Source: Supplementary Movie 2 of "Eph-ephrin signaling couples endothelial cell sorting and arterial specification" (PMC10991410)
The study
The authors use mouse retinas and cultured human endothelial cells to ask what the receptor EphB4 and its ligand ephrin-B2 do in artery formation, including how cells behave under fluid flow.

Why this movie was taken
It is one of three flow movies (control siRNA; EPHB4 siRNA; EPHB4 plus DACH1 siRNA). This one shows human umbilical venous endothelial cells (HUVECs) treated with EPHB4 siRNA, put under laminar flow at arterial shear stress (15 dyn/cm2) 24 h after knockdown. Single panel, greyscale transmitted light, no fluorescent marker; black strips at the edges are outside the image. The white arrow gives flow direction (upwards). Dots and lines are manual tracks of selected cells, added afterwards: purple, cells classed as migrating with flow; yellow, against flow, judged by position at 24 h relative to the start. One frame every 10 min; printed clock 00:00 to 24:00 (h:min). No scale bar.

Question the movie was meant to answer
How do EPHB4-depleted endothelial cells move, relative to the direction of flow, over 24 h?

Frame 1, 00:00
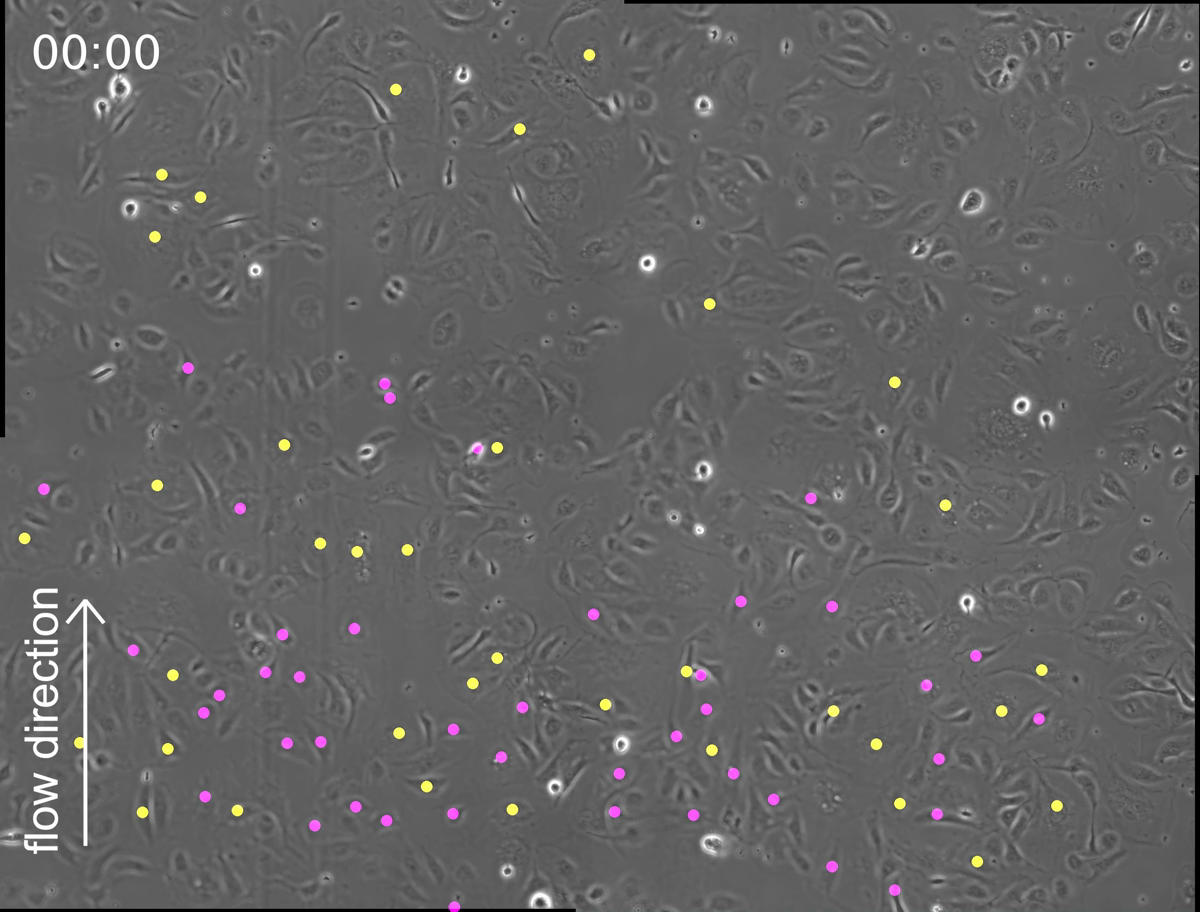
These are human umbilical vein endothelial cells, the lining cells of a vein, attached to a surface and exposed to arterial-level shear. In other work, endothelial cells sense shear through junctional complexes (PECAM-1, VE-cadherin, VEGF receptors) and other membrane sensors, then reorganise actin and adhesions, set a front-rear axis, and often migrate against flow. In growing vessels, such movement helps carry venous and capillary cells into arteries. EphB4, a vein-enriched receptor tyrosine kinase, signals when it binds ephrin-B2 on a neighbour. Here EPHB4 was targeted by siRNA 24 h earlier, so the test is whether reduced EphB4 changes the direction cells choose; knockdown itself cannot be seen.

At the start the cells show no common axis: flattened polygonal cells lie beside spindle-shaped ones pointing in many directions, as expected before a long shear response. The layer is incomplete, with cell-free gaps, so cells have room to crawl and contact with neighbours is uneven. A few rounded, highly refractile cells could be dividing, dying or poorly attached; one frame cannot say which. Future with-flow and against-flow cells are intermingled in much of the layer, but those labels come from their 24 h positions, so they reveal no polarity or movement yet.

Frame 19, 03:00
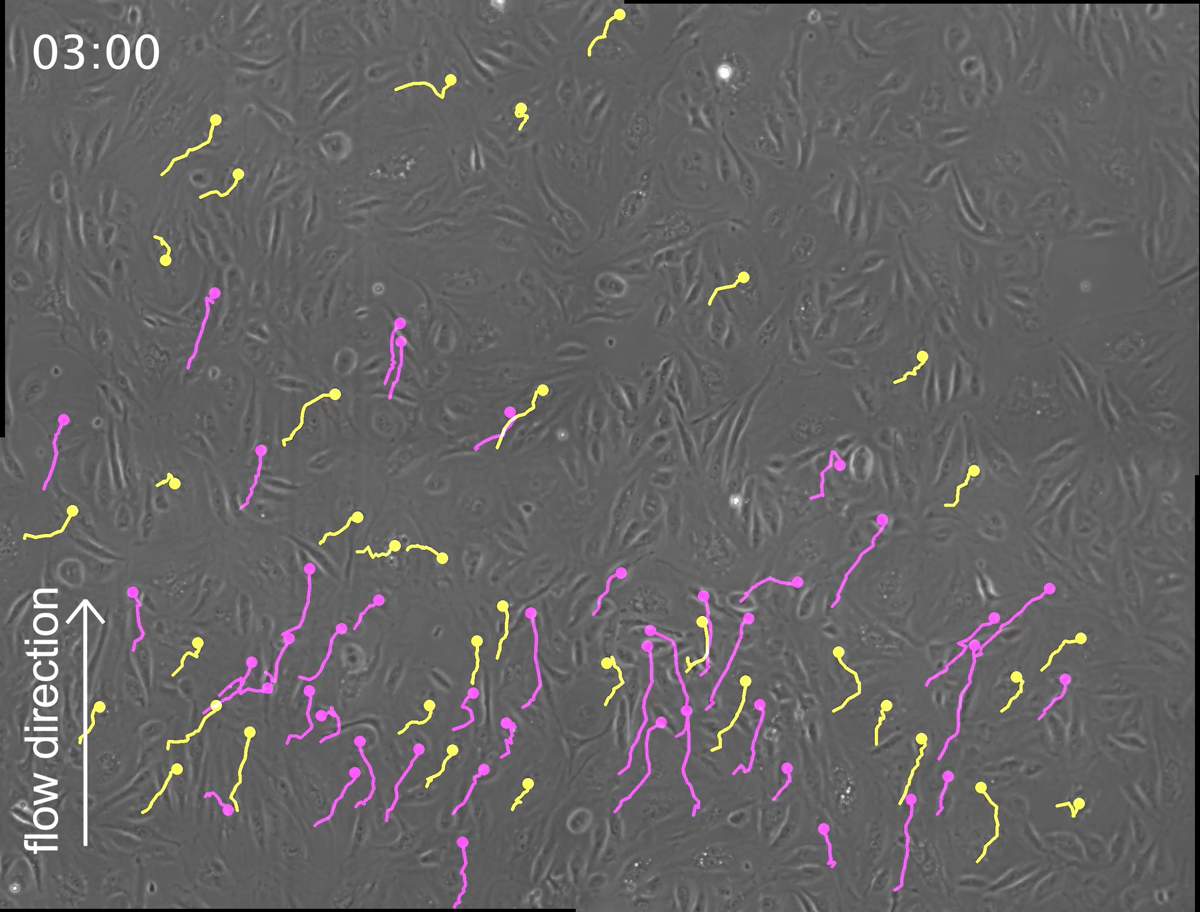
Flow has set most of the layer crawling downstream, including cells classed as against flow. Most tracks already lean downstream in the first hour and keep lengthening. The fastest with-flow cells cover more than two cell lengths, while against-flow cells typically cover clearly less than one or wander, and a few in each class go sideways or slightly upstream. The final classes therefore do not yet separate by direction, and against-flow cells would have to turn around later. The shared sideways lean is mostly frame drift, because debris in cell-free gaps shifts with it, and drift adds a little to the downstream distances; neighbours' very different paths still show real crawling.

Many cells have also become slimmer, and a weak bias toward the flow axis appears, although many still lie across it. In other endothelial work, 15 dyn/cm2 laminar flow activates Rac at the downstream edge within 30 min [PMC5708838]; that probably contributes here. Control-siRNA cells in the companion movie also start downstream, so this first run does not depend on losing EphB4. Most rounded, refractile cells disappear early, probably because flow removed loosely attached ones, though some may have spread.

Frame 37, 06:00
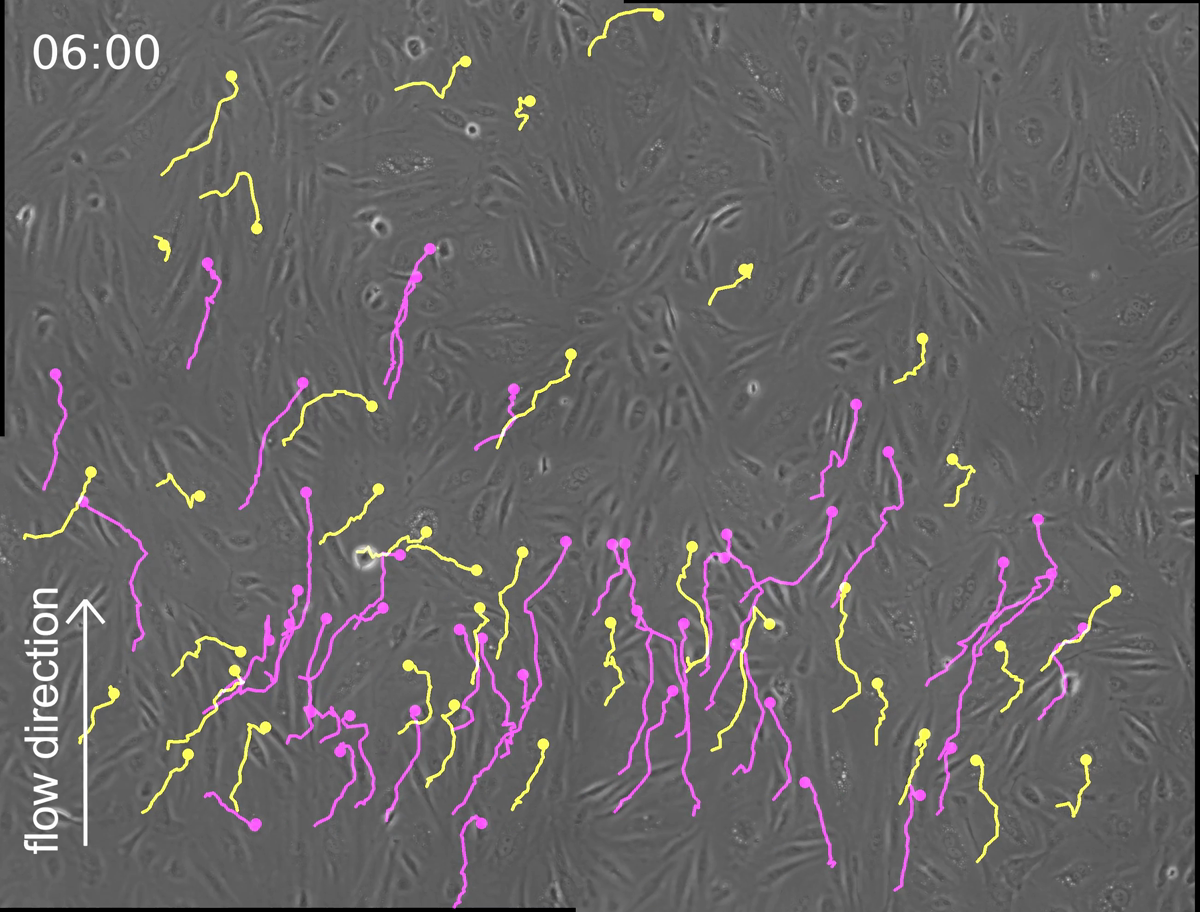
The layer is still moving mainly downstream, but some cells are now losing or changing their heading. Nearly all with-flow cells gain more downstream distance, several by as much again as in the first three hours, while others stall. Against-flow cells mostly gain less, and several bend sideways. One makes the first clear turn, going upstream from about 04:00 and ending below its starting level. So the classes are separating through persistence and by individual turns, with no layer-wide reversal.

Probably each cell stabilises its own front-rear axis at its own pace; in other work, adhesions, microtubules and Golgi take hours to reorient under shear. Crowding by neighbours could also deflect cells. Many cells are slender and often share an axis with neighbours. Their weak bias toward the flow axis is no stronger than at 03:00, so alignment lags behind migration. A conspicuous cell rounds up at 05:50 and is large and refractile at 06:00, perhaps entering mitosis or loosening; no daughter cells are resolved yet.

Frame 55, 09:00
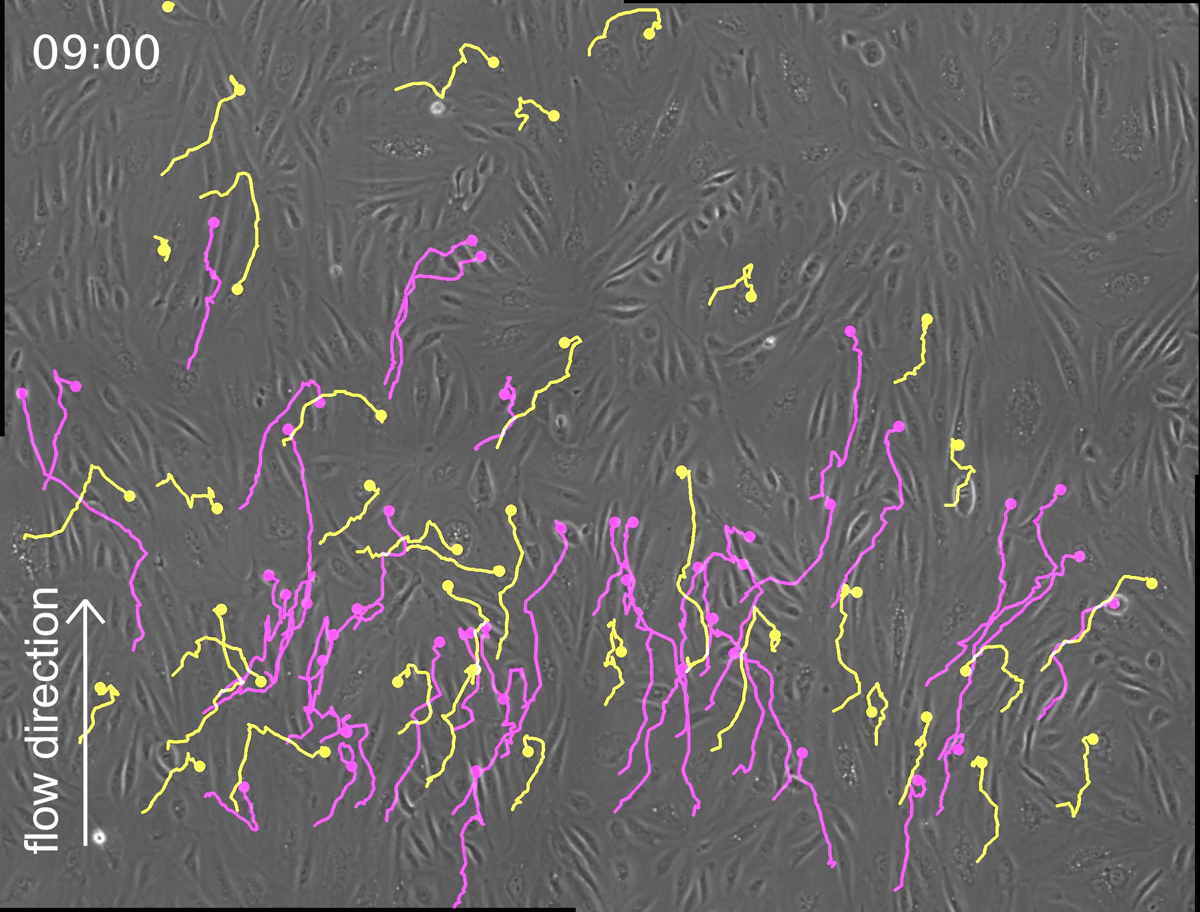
The downstream run is running out: most cells have slowed sharply, and more are abandoning their heading. Many with-flow cells gain only a fraction of what they covered in either earlier three-hour period, though roughly a quarter still gain most of a cell length or more. Two neighbours turn sideways together and several stall or slip slightly upstream. Against-flow cells as a group now make no downstream headway: nearly half have begun to move upstream, while about a quarter still move downstream. Turning therefore spreads cell by cell and affects both classes.

This fits a transient flow-onset response giving way to slower repolarisation, though contact with neighbours could also brake or deflect cells. Elongated cells are now lining up with the flow: well over half lie near its axis, up from under half at 06:00, although local fans and oblique streams remain. The axis is thus being set while the direction of travel along it is still undecided.

The layer is also proliferating. The cell rounded at 06:00 splits into two at 06:20. A tracked against-flow cell rounds at 06:50 and divides at 07:30, and another shows a metaphase plate before separating at 07:40. Rounding at this stage can therefore be mitosis, and division interrupts crawling.

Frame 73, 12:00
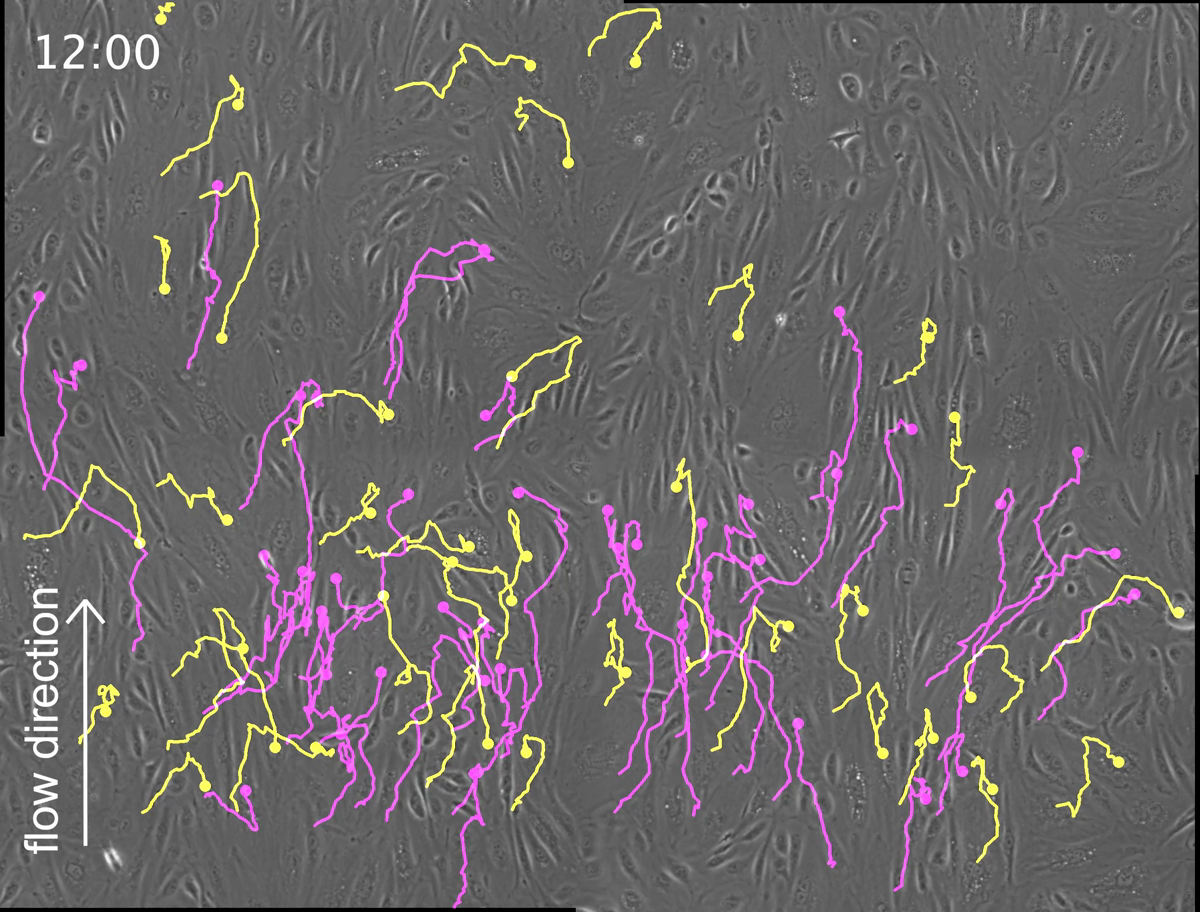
Upstream migration has now become the main behaviour of the against-flow cells, so the two classes clearly separate by direction for the first time. About three quarters of against-flow cells crawl upstream, typically less than a cell length, though a few cover more. Many retrace only part of their early run and still lie downstream of their start. The switch is incomplete: one makes a long downstream run, and others stall or move sideways.

With-flow cells have not turned as a group. About half still advance, a quarter of the group by more than half a cell length; the rest creep, circle or slide sideways, and some slip upstream. Because neighbours move in opposite directions, stage drift cannot explain the split.

Probably, more cells have rebuilt their front-rear axis to face flow, while others lack a stable axis or are held by neighbours. Alignment has advanced too: about two thirds of elongated cells now lie close to the flow axis, with oblique streams left in places. Because cells travel both ways along this shared axis, alignment alone does not set their heading.

One cell retracts from a spindle, shows a metaphase plate at about 09:20 and separates into two daughters by 09:40; both flatten within the next half hour, so division continues under arterial shear.

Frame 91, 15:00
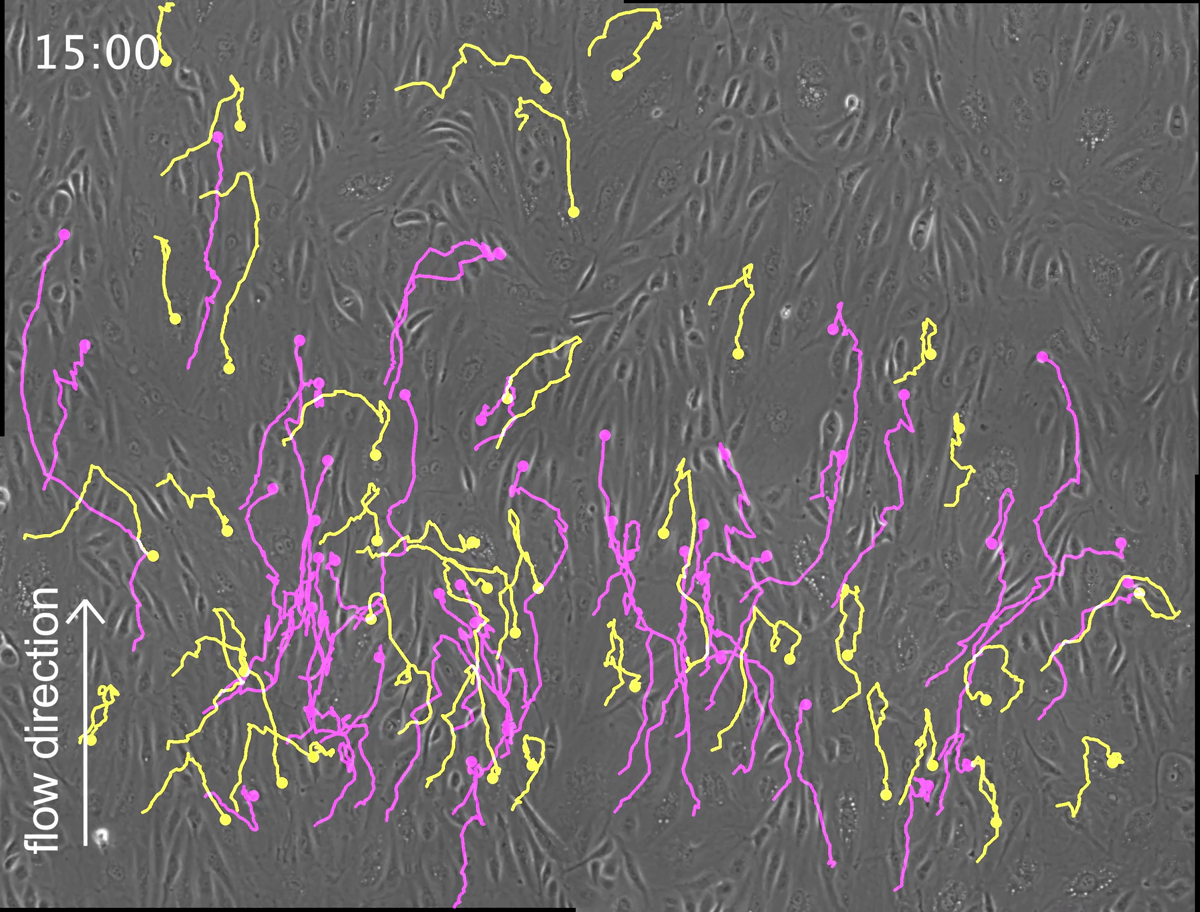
Cells in the same layer are now committing to opposite headings. Nearly all against-flow cells crawl upstream in steady steps, usually less than a cell length, and only a few stall, slide sideways or drift downstream. More of them have fallen back to or below their starting level, though others have not.

The with-flow group has spread out rather than recovered: its typical gain is no larger than at 09:00-12:00, but its leaders are faster. Several cells make long, straight downstream runs, the fastest roughly two cell lengths, while others still creep and a few back upstream. Opposite movement among close neighbours again argues against drift.

Under the same shear, cells have probably stabilised different front-rear axes, through differences in flow sensing, residual EphB4 or neighbour contacts; this movie cannot separate these. Because classes were assigned from 24 h positions, some late divergence is expected, and selected tracks may not give population proportions. Most slender cells, about seven in ten, now lie near the flow axis, with a few oblique bands left, so the layer shares an axis while its cells disagree on which way to travel along it.

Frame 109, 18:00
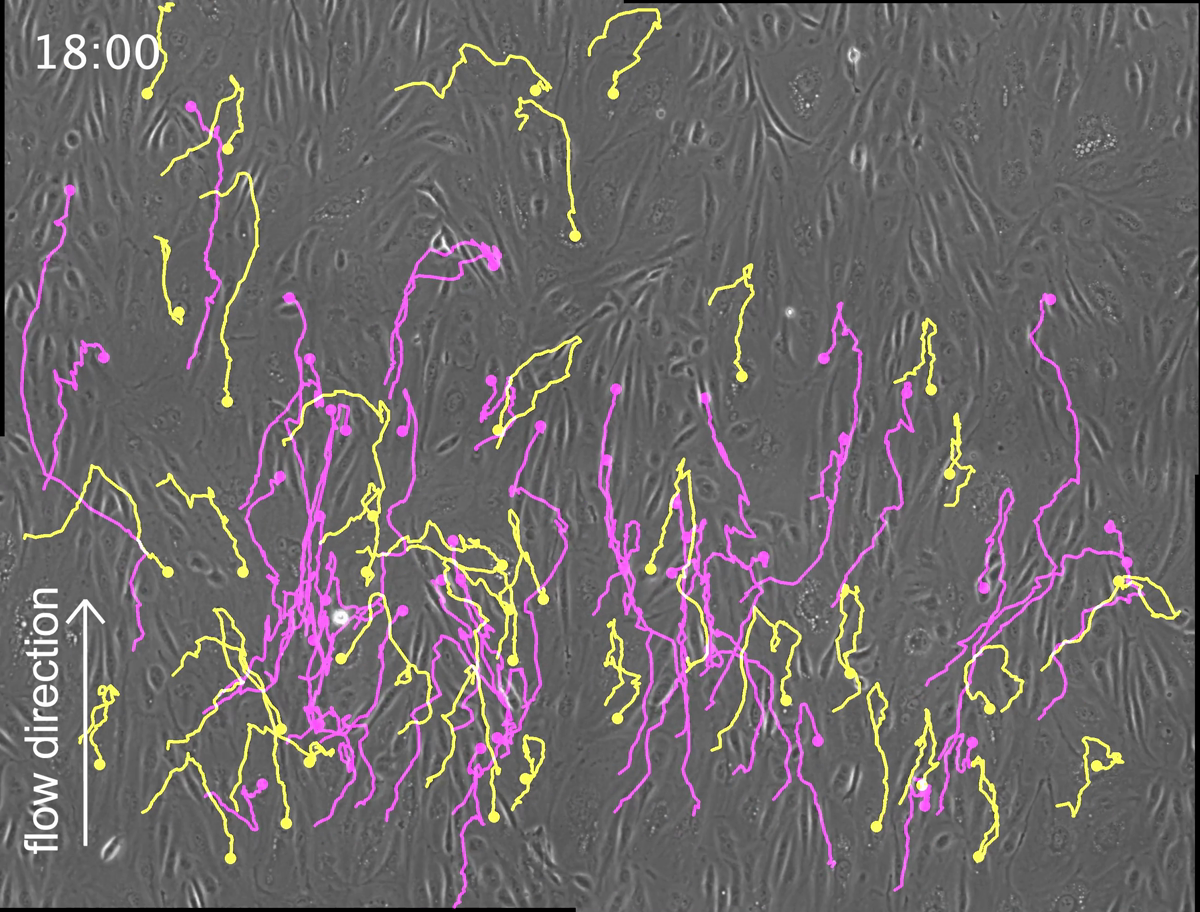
The two migration states are now holding steady, with the upstream one more uniform. Almost every against-flow cell crawls further upstream, usually by about half a cell length and in the best case about one. Stalls are few, and hardly any slip downstream. Having turned at different times, these cells now share a heading, as expected if each has probably stabilised a front-rear axis facing the flow.

The with-flow cells are less uniform, and the fastest have slowed since 12:00-15:00. Several still advance downstream by about a cell length, others creep or stall, and a few move clearly upstream. Their class therefore reflects net displacement, much of it gained early, and some may be repolarising late.

About seven in ten slender cells lie near the flow axis, unchanged since 15:00, with oblique bands persisting locally. Alignment has paused while upstream migration goes on.

One cell near the upstream edge is round and highly refractile from about 15:30 to 17:00, then partly respreads into a short spindle by 18:00. It did the same between about 09:00 and 12:30. No daughters appear, so this is probably a weakly attached or stressed cell repeatedly losing and regaining its grip, not a dividing one.

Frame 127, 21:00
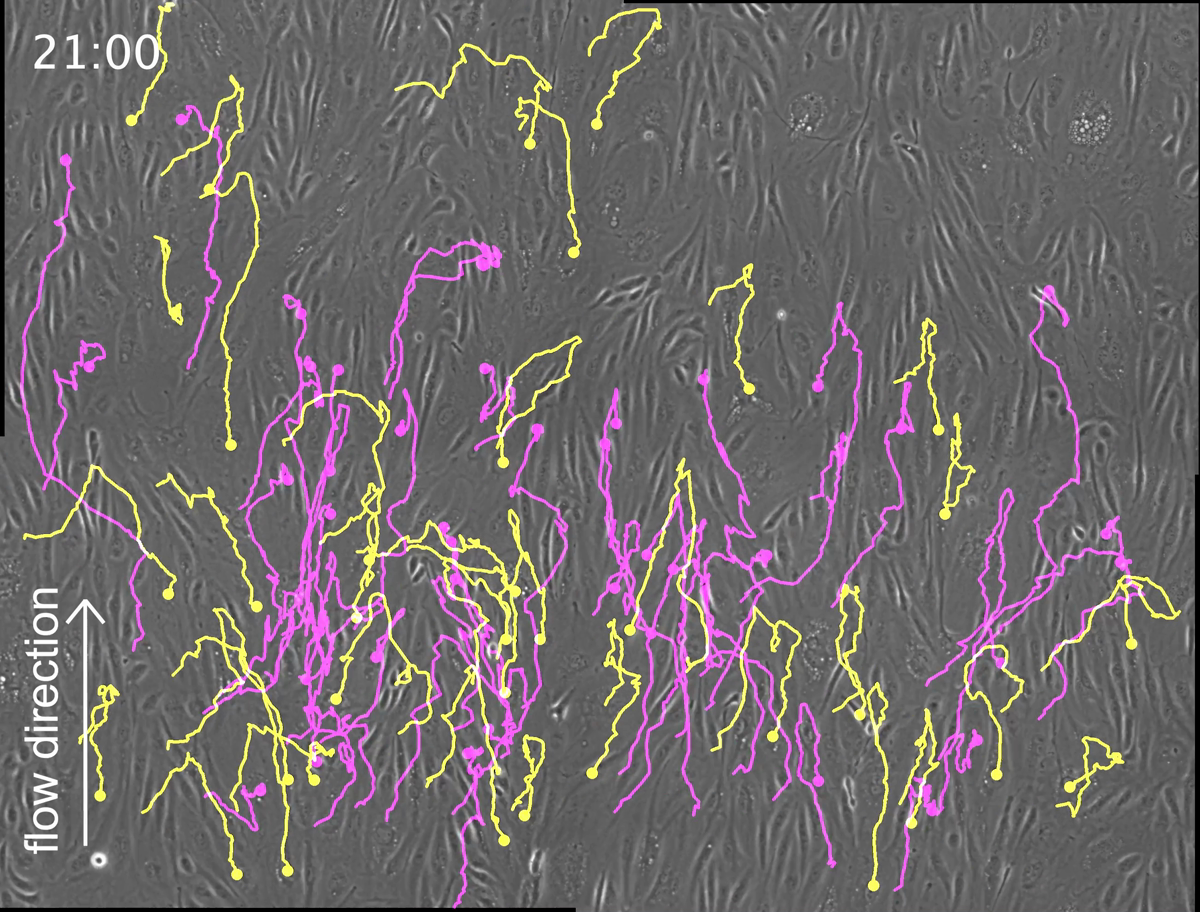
The upstream state is spreading, while downstream migration is fading, so the two opposed states are no longer steady. Nearly all against-flow cells advance upstream again, typically about two thirds of a cell length and at best just over one; one reaches the upstream image edge and its track disappears. Several with-flow cells now also turn or continue upstream, a few by a cell length or more. Many others stall, and only a few still gain ground downstream.

Their class therefore increasingly records early displacement rather than present direction. Late repolarisation probably explains this, with cells crossing at different times, although neighbours could also push or block them. The few downstream movers argue against drift.

Alignment tightens again, with about three quarters of slender cells near the flow axis and only scattered oblique bands. The weakly attached cell near the upstream edge stays spindle-shaped until about 19:00, then rounds up for a third time and is compact and highly refractile from 19:30 to 21:00, so its respreading has failed again.

